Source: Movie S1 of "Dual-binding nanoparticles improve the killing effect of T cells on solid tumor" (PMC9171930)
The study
The authors attach magnetic nanoparticles (an iron oxide core carrying hyaluronic acid and PEG-maleimide) to the surface of activated mouse CD8+ T cells, then test how the cells behave in a magnetic field and against solid tumours in mice.

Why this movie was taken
It is part of the in vitro tests of the modified cells. About 1 million nanoparticle-coated CD8+ T cells were gently dropped into culture medium on one side of a petri dish, with a magnet placed at the opposite side, and were recorded by a camera on a microscope. The view is a single greyscale panel that appears to be transmitted light; no fluorescent marker is described for this recording. The frames seen carry no clock, scale bar or labels, and the magnet's position is not marked. Frame interval, playback speed and total real time are not stated. The field of view differs between the first and last frames.

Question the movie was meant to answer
How, if at all, do the nanoparticle-coated T cells respond to the magnet over time?

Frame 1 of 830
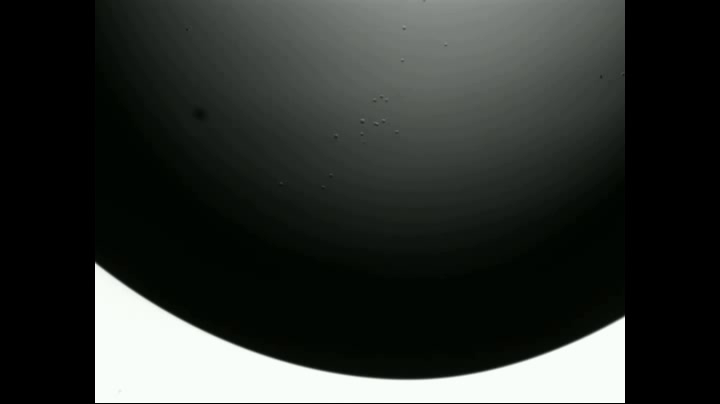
The system is a suspension of activated mouse CD8+ T cells, killer lymphocytes that normally find targets by crawling on adhesive surfaces and following chemokines. In plain medium, with little to grip, such cells mostly settle and drift. A T cell has almost no magnetic response of its own, so the iron oxide particles on its surface are meant to supply one. The maleimide probably anchors them to thiols on membrane proteins, and hyaluronic acid may also engage CD44. In a field gradient, each coated cell should feel a pull set by its particle load and distance from the magnet, opposed by viscous drag. The experiment asks whether that pull can transport whole cells; it does not by itself test killing or active migration.

At this moment, only about twenty small refractile bodies, presumably T cells, lie in view, some loosely grouped and others alone, so most of the roughly one million added must be elsewhere. They form no dense aggregate and no front packed against the curved boundary, which is probably the edge of the medium, although its dark margin could hide cells. One frame cannot reveal motion, so these cells may be settled, drifting or already being pulled. Later, shared directed movement would suggest magnetic capture, but flow from dispensing could mimic it.

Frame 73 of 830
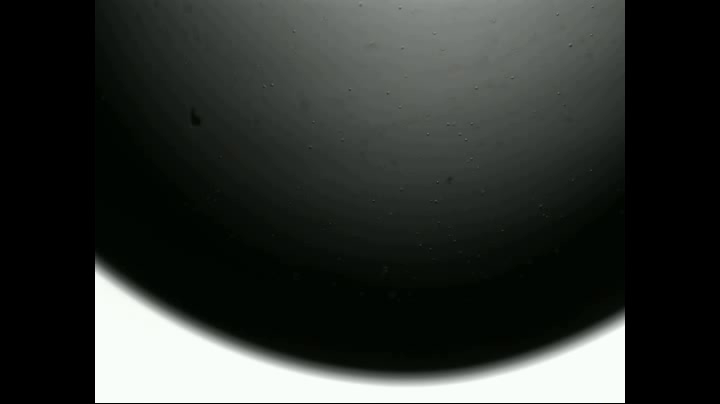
The cells behave as two populations: some are carried toward the curved boundary while neighbours hold their place. One lone cell beside that edge advances in even steps, and several farther inside travel the same way, some also veering sideways and covering more ground. A few in the original loose group barely move, so camera drift cannot explain the transport. T cells crawling on their own would not be expected to share a direction, so a force or flow is probably dragging them passively. A magnetic pull that varies with particle load would fit, with the stationary cells perhaps stuck to the dish or poorly coated. Residual flow, faster above the floor than at it, would fit equally well, and the magnet's side is unknown.

Many more cells are now visible, scattered without aggregating, but the focus shifted late in the interval, so this may partly reveal cells already present at another height rather than arrivals.

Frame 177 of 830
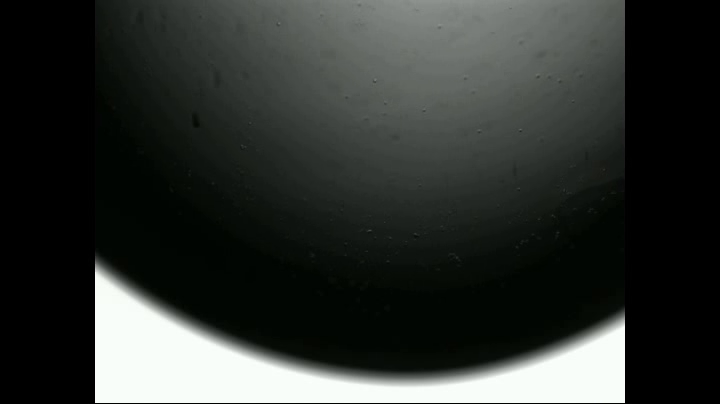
The coated T cells keep travelling toward the curved boundary, and more of them now gather in a loose band just inside its dark margin, many in small clumps. Farther in, a row of cells moves outward and sideways while nearly keeping its spacing, so a shared force or flow is still carrying them passively. The number in the open field hardly changes while the band fills, as expected if supply and removal balance there. The slow group seen earlier is no longer in view, but it faded as the focus changed and was never seen to leave; those cells may still rest at another height, so adhesion to the dish stays open. A dark speck that has not moved shows that the view itself is steady.

Continued supply with retention near the edge fits magnetic capture better than a brief dispensing current, which should fade. Circulating flow remains possible, especially given the sideways drift. The clumping may reflect crowding, activated T cells sticking together, or attraction between magnetised particle coats. A dark curved edge has also appeared beside the band; it could be a shifting meniscus, which would favour fluid movement.

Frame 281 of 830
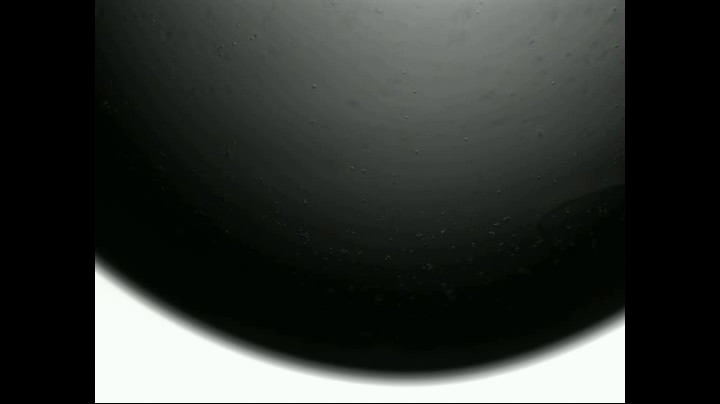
The coated T cells are still feeding the loose band near the boundary, which is now fuller, and whole aggregates have begun to pass straight through it. Late in the interval a compact cluster crosses the open field, stretches into a column of many cells pointing outward, and then reaches the dark margin as a blurred clump. If these successive shapes are one aggregate, it first travels some twenty times faster than typical moving singles, then slows in steps inside the margin. Magnetic particle clusters elsewhere form chains along the applied field (PMC9503060), and in the companion recording of these cells (Movie S2) multicell columns swing round together while single cells stay in place. The column here probably is such a chain, with pooled iron pulling harder than its extra drag holds it back. Faster fluid remains possible.

A faint haze thickens along the outermost edge, so cells may already be collecting there, beyond the band.

The dark speck that had been fixed leaves early. A dark body then seen farther outward, perhaps the same one, drifts slowly inward before stalling, so some fluid probably moves against the cells. The dark curved edge advances slightly early, then holds nearly still while cells keep coming, which weakens a moving meniscus as their driver.

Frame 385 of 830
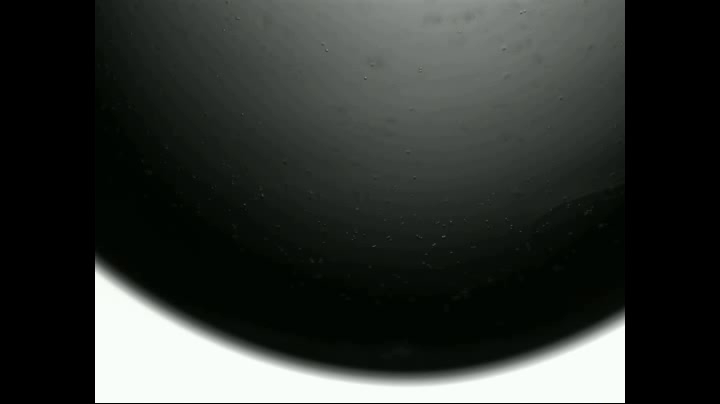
The coated T cells remain in steady transit toward the boundary, and large aggregates now overtake them and pass through the band. About midway, a many-celled cluster appears at the inner edge of the view, is next seen as an outward-pointing column in the band, then as a blurred clump deep in the dark margin that slows and stalls against the outer edge. If matched correctly, it crosses most of the field in one step, tens of times faster than the singles. At least two smaller aggregates then cross the band into the margin, slowing as they go. More iron per unit drag would predict such speed, although fluid at another height could add to it. The slowing may come from thinning liquid, contact with the floor or cells already lodged there.

The haze along the outer edge brightens as the large clump arrives and keeps a patch where it stopped, so an accumulation of cells is probably forming there. The band is thus a way station, not the end of the route.

Some cells are nevertheless held in the band: a couple of doublets occupy the same spots throughout the later part, so retention is not uniformly loose. Settling, adhesion or a downward magnetic component could hold them. The dark curved edge stays put while transport continues.

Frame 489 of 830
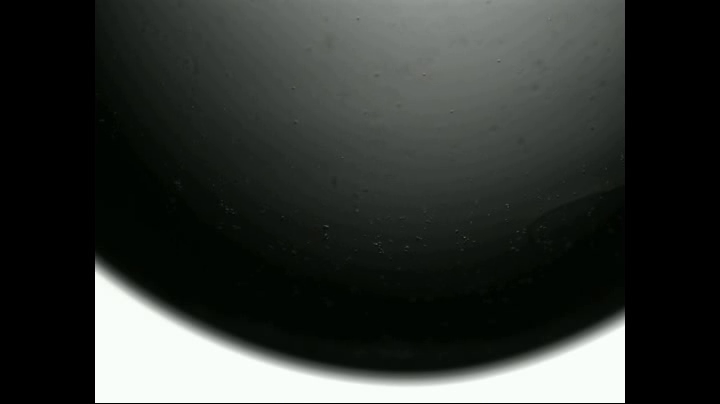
The coated T cells are still moving toward the boundary, and those in the band are increasingly grouped into multicell clumps separated by sparser stretches. Late on, three open-field cells can be matched. All step outward with varying sideways drift, while a probable fourth advances less. Unequal particle loads or different heights in the flow could explain this.

A dark, two-part body, probably a multicell aggregate although debris is possible, also crosses the open field late on. It runs almost straight outward in nearly equal steps, more than ten times faster than the singles, and ends as a blurred clump in the dark margin. A straight run toward the edge gives no support to fluid sweeping along the boundary, and a magnetic pull on pooled iron would explain the speed; faster fluid at its height is not excluded.

One clump in the band keeps its place through the later part while others rearrange, so retention remains mixed. Activated T cells may adhere through surface integrins, and magnetised coats may attract, but arrival in a crowded region could be enough; no cell is clearly seen binding another. The haze along the outer edge has thickened again while the dark curved edge stays put, so cells are probably still collecting there.

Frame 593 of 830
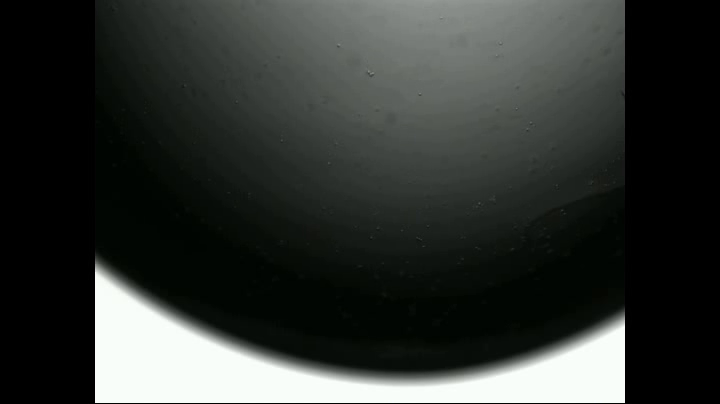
The coated T cells continue to be carried toward the boundary, but the band holding them turns over rather than simply filling. Early on, two open-field cells can be followed in fairly even steps, both outward with the same sideways drift, one nearly twice as fast as the other. Unequal iron loads or different heights in a flow would both explain that.

In the band, the upright clump that had kept its place stays for the first half and then goes abruptly. A short chain of cells arrives just above it; at the next moment the clump is missing, and a brighter clump lies farther out and then deep in the dark margin. The newcomer probably knocked or pulled the held cells loose and carried them on, since joined cells pool their iron. Their hold was therefore breakable, which fits resting on the dish or weak adhesion.

A doublet elsewhere never moves, and a loose new cluster holds its position late. The band ends with fewer distinct cells while the haze at the outer edge thickens slightly, so some have probably moved on to it.

A small cluster and a doublet also appear in the open field, so crowding in the band cannot be the only cause of clumping. Cell adhesion, attraction between coats or clumps present when added remain possible.

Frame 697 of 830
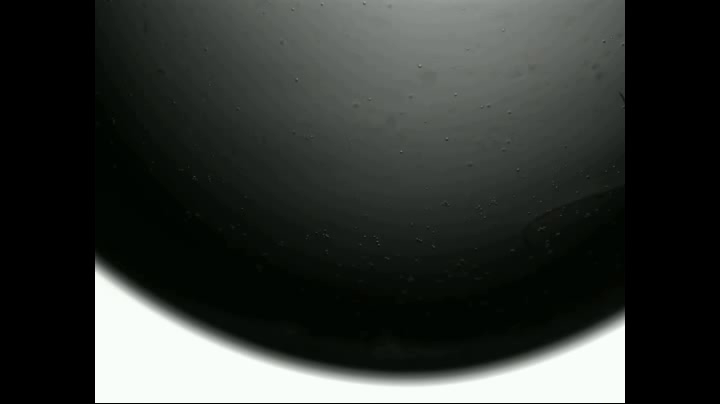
The coated T cells are still being delivered to the boundary, and groups travel faster than typical lone cells. The open-field cluster, if matched correctly, advances about half again as far as a nearby single early on, and late on a doublet steps nearly twice as far as a neighbouring single. Between these, a much larger blurred body of two lobes, probably an aggregate, crosses the whole field almost straight outward at about ten times the usual single-cell speed. It keeps its shape and gathers speed, ending about half again as fast as it began, before fading into the dark margin.

Joined cells add their iron and hence their pull, while drag rises less, and the pull should strengthen nearer a magnet. A magnetic force therefore predicts both the rank by size and the acceleration, whereas flow toward a closed edge would be expected to slow. The blur puts this body at another height than the focused cells, so faster fluid there cannot be excluded.

The band regains many distinct cells, so the earlier thinning was not a lasting loss. Its long-held doublet and the loose cluster both stay put while fresh cells pass through the open field, which supports local retention by settling, adhesion or downward pull. The dark curved edge remains still.

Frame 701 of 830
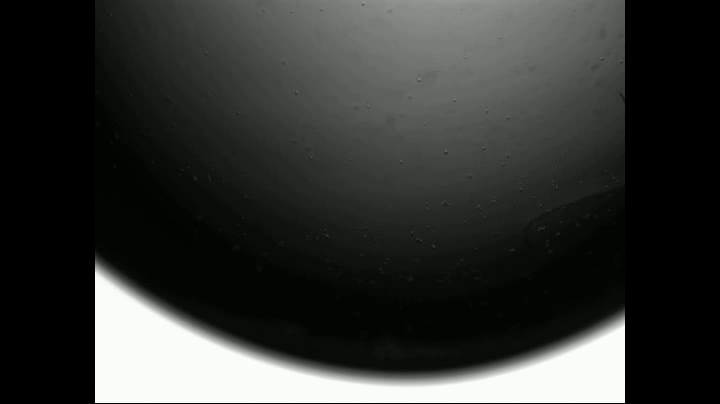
The coated T cells are still carried toward the boundary, and neighbours travel at very different speeds. Two cells start side by side in the open field, but one shoots straight outward, about nine times as far as its partner; it had been moving at nearly this rate before they met and is gaining slightly. Most other singles fall between, with little sideways drift. Proximity therefore need not mean binding, and a lone cell can outrun small groups, so size is not the only thing that sets speed. For labelled cells in suspension, magnetic pull balances viscous drag, and the speed of each cell has been used to read out its iron load (PMC4029272). Very uneven loading could thus explain the spread here. Cells at different heights in flowing medium could too, and the movie cannot separate these.

In the band, the long-held doublet and several small clusters keep their places, while a small loose group between them probably slides farther outward. If so, the driving force or flow still acts there, making sluggish fluid alone a poorer explanation for retention. The held cells are more likely resting on or sticking to the dish.

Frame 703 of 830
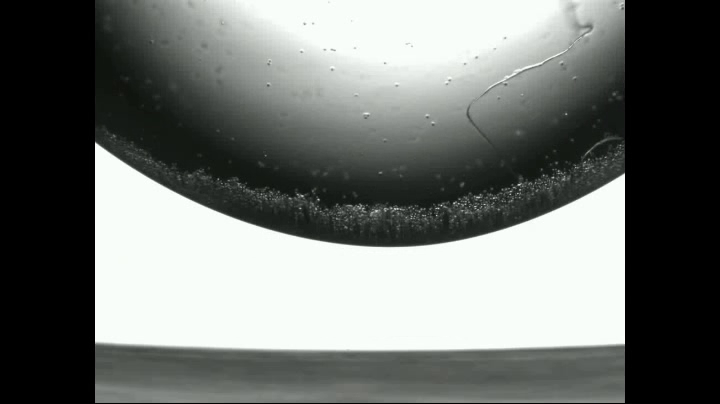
The coated T cells now form a dense bank packed against the outer boundary, far more than the loose band ever held, with scattered cells still in the open field. The recording has jumped to a different view, focus and illumination, so the bank cannot be traced cell by cell to what came before. It is probably the haze that had been thickening along the same outermost rim, now in focus: that haze more than doubled during the earlier view, was strongest along the middle of the arc, and rose when an aggregate arrived. The loose band was therefore a stop on the way, and the outer edge is where cells collect. How much was added during unshown time is unknown.

The bank is thickest along the middle of the arc and thinner toward one side, as a localised magnetic pull would produce. Evaporation-driven flow can also pack cells at a liquid edge, and no magnet-free or uncoated control is shown. The bank's ragged inner face and outward-pointing streaks fit chaining too: magnetised cells may stack along field lines. Optical smearing at a curved meniscus could also draw out such streaks.

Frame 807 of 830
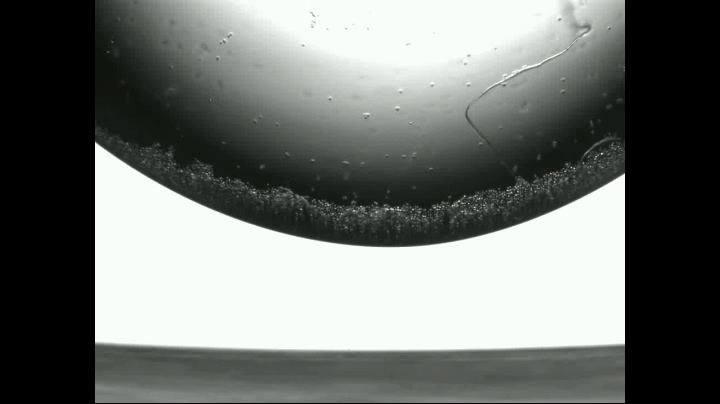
The dense bank of coated T cells grows mainly in bursts, as whole multicell aggregates arrive beside a slow trickle of singles. Three large aggregates can be followed. The first enters well inside the field, moves almost straight outward at several times the speed of the moving singles or more, gains speed by about a third to a half as it nears the edge, and joins the bank. Two more then enter farther along the arc and head almost straight for the thin flank, one of them faster still. The last overruns a small group lying ahead of it, which is not seen separately afterward, so it probably picked those cells up.

Both later aggregates leave mounds on the flank that largely keep their shape, so their cells probably cohere. The flank there thickens by about a third within a few moments, then changes little for the rest of the interval.

Pull rises with total iron faster than drag rises with size, and a field gradient steepens toward a magnet, so magnetism predicts both the speed and the acceleration. Flow toward a closed edge should slow instead, although it is not excluded. Speed does not follow size alone, so iron loading or height probably differs between aggregates. Uneven supply also shapes the bank, which makes its thin flank weaker evidence for a localised pull.

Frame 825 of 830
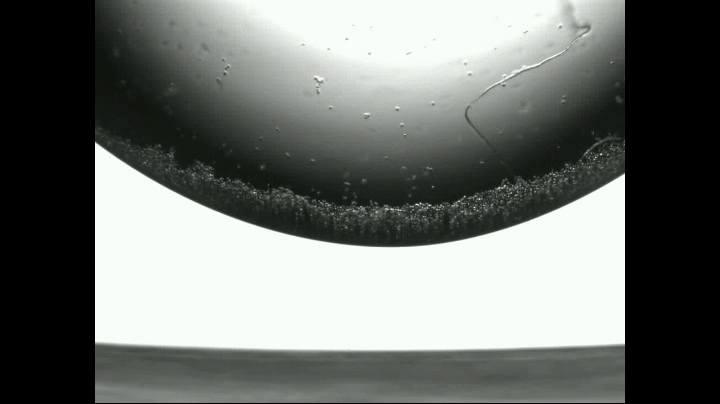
The coated T cells keep enlarging the bank, and speed now tracks group size more clearly. A branched cluster in sharp focus advances steadily outward, about twice as far as a smaller group beside it and several times farther than nearby singles, which creep or stay put. Both groups gain about a third in speed as they go, which a gradient steepening toward a magnet would predict. Similar focus suggests similar heights, so faster fluid above is a weaker explanation, and higher total iron per unit drag a better one. Size is not everything: one sharp doublet never moves, probably stuck to the dish or poorly coated.

Two larger aggregates are far faster still. Each runs almost straight outward from inside the field to the bank within a few moments, one reaching the flank and the next the middle, which fits a pull. The first leaves a small new mound; the second soon spreads into the bank face, locally thickening it, so cohesion on arrival is less uniform than I suggested.

One single catches a slower neighbour, slides around it at touching distance and moves on, so contact between coated cells need not bind them. Without a magnet-free control, flow cannot be excluded.

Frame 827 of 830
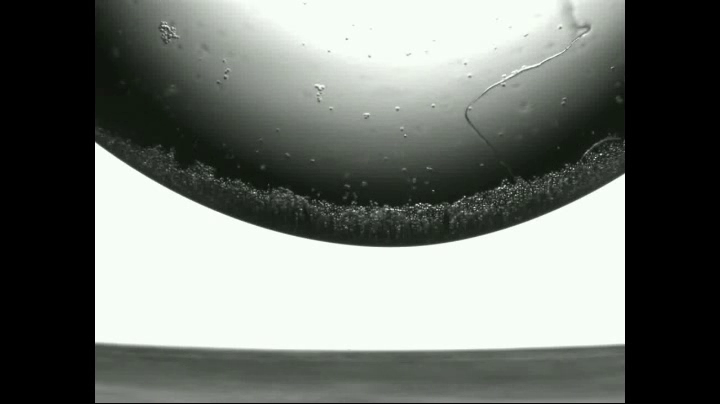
The pull or flow still moves the coated T cells at speeds that follow group size, and a much larger aggregate has now joined them. This cluster, of perhaps twenty cells, lies in sharp focus in the open field, where no trace of it was visible before. If it entered from outside the view, it travelled several times farther than the branched cluster did in the same time. That fits total iron rising faster than drag, although its path was not seen.

The branched cluster advances about twice as far as the fastest nearby single while keeping its shape and its outward-pointing stem, so its cells are firmly joined, and magnetic chaining could explain the alignment.

One single closes on a slower, smaller body just ahead of it. Unequal speeds could thus bring cells together and seed new groups, though no contact is seen. The sharp doublet still does not move, and the bank barely changes, so its growth is probably intermittent.

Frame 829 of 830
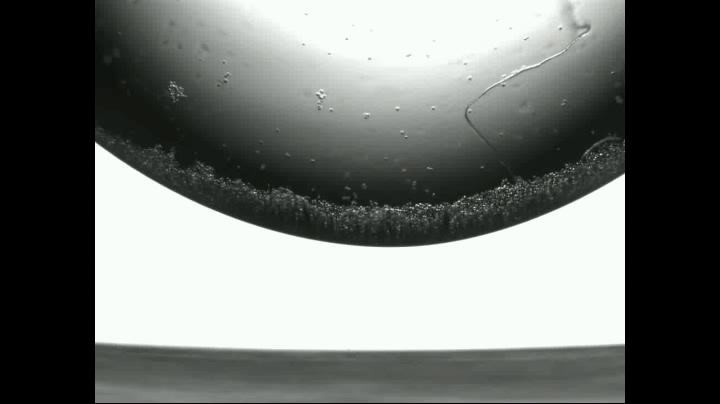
The largest aggregate in view now moves by far the fastest of the coated T cells, leaving lone cells almost in place. The twenty-cell cluster, if it is the same one, covers a large part of the open field in one step, seven to eight times as far as the branched cluster, while fixed fibres do not shift. Pooled iron predicts this order, but twenty similar cells should outrun one only several-fold, so the lead looks too large for size alone. It also moves faster than the comparably large or larger clusters seen earlier in this view. Richer particle loading, less friction from the dish or faster fluid could add to it.

Its path runs almost parallel to the branched cluster's rather than toward its own nearest edge, which fits a pull from one side better than evaporation drawing cells outward everywhere. It arrives looser and more ragged, so its cells have probably turned or rearranged while staying joined.

The single chasing a slower body has narrowed the gap without clear contact. The sharp doublet and the bank hardly change. Flow remains untested without a magnet-free control.

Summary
Coated T cells behave here as passive cargo: iron oxide on their surface should let a field gradient pull them against viscous drag, without crawling. Real time is unknown, so I give frame numbers. At frame 1 about twenty cells are visible and no front has formed. By frame 73 several move outward in a shared direction, and from 177 to 697 a steady supply feeds a loose band inside the dark margin. Some clumps there stay put while others leave, so the band turns over. Large aggregates cross the field far faster than typical singles (263 to 271, 327 to 337, and probably 473 to 479 and 661 to 679) and enter the dark margin. A haze against the outermost edge more than doubles between 73 and 701. At 703 the recording jumps to a different view, where a dense bank lines the edge; it is probably that deposit in focus. The bank then grows in bursts as whole aggregates arrive (751 to 759 and 813 to 819), and hardly changes from 825 to 829. One sharp doublet never moves. Pooled iron could explain why aggregates lead, though heights, loading and flow also matter.

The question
The movie answers partly. The coated cells move collectively outward and collect at one edge, first in a loose band and, probably from early on, in a deposit at the outermost rim. This is the response expected if the magnet lies beyond that edge. Aggregates outrun similarly focused singles, run nearly straight outward, and several gain speed on the way (661 to 679, 733 to 751, 811 to 829), as a gradient steepening toward a magnet predicts and flow slowing at a closed edge does not. Against a clear answer, the magnet's side is unmarked, no uncoated or magnet-free control is shown, and flow could still contribute. The companion recording (Movie S2) shows multicell columns of such cells swinging round while singles stay, which supports a magnetic response but is not a control. The cut hides part of the accumulation, and speeds cannot be calibrated. Killing and active migration are not tested.

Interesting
1. Aggregates travel up to tens of times faster than most singles. Clumping could speed magnetic delivery, but might hinder passage through small vessels. I am fairly sure of the speed difference and less sure of its cause; one early single outran small groups, and large aggregates are not ranked by size. Track cells by cluster size with the magnet present, absent and moved, alongside non-magnetic beads that report flow.

2. Joined cells stay together and may gather others: the branched cluster keeps its shape for most of its run, a large aggregate probably picks up a small group (751 to 753), and a held clump in the band vanishes as a chain arrives (551 to 553). Yet one single touches a neighbour and moves on. Magnetised coats may chain, or integrins such as LFA-1 may bind activated T cells to each other. I am fairly sure of the cohesion, not of the mechanism. Remove the magnet, block LFA-1, or compare with uncoated activated cells.

3. Neighbouring singles move at very different speeds, and the sharp doublet never moves. Particle loading may vary widely between cells, or some may stick to the dish. I am fairly sure of the variation and unsure of its cause. Label the particles fluorescently and compare load with speed on a non-adhesive dish.

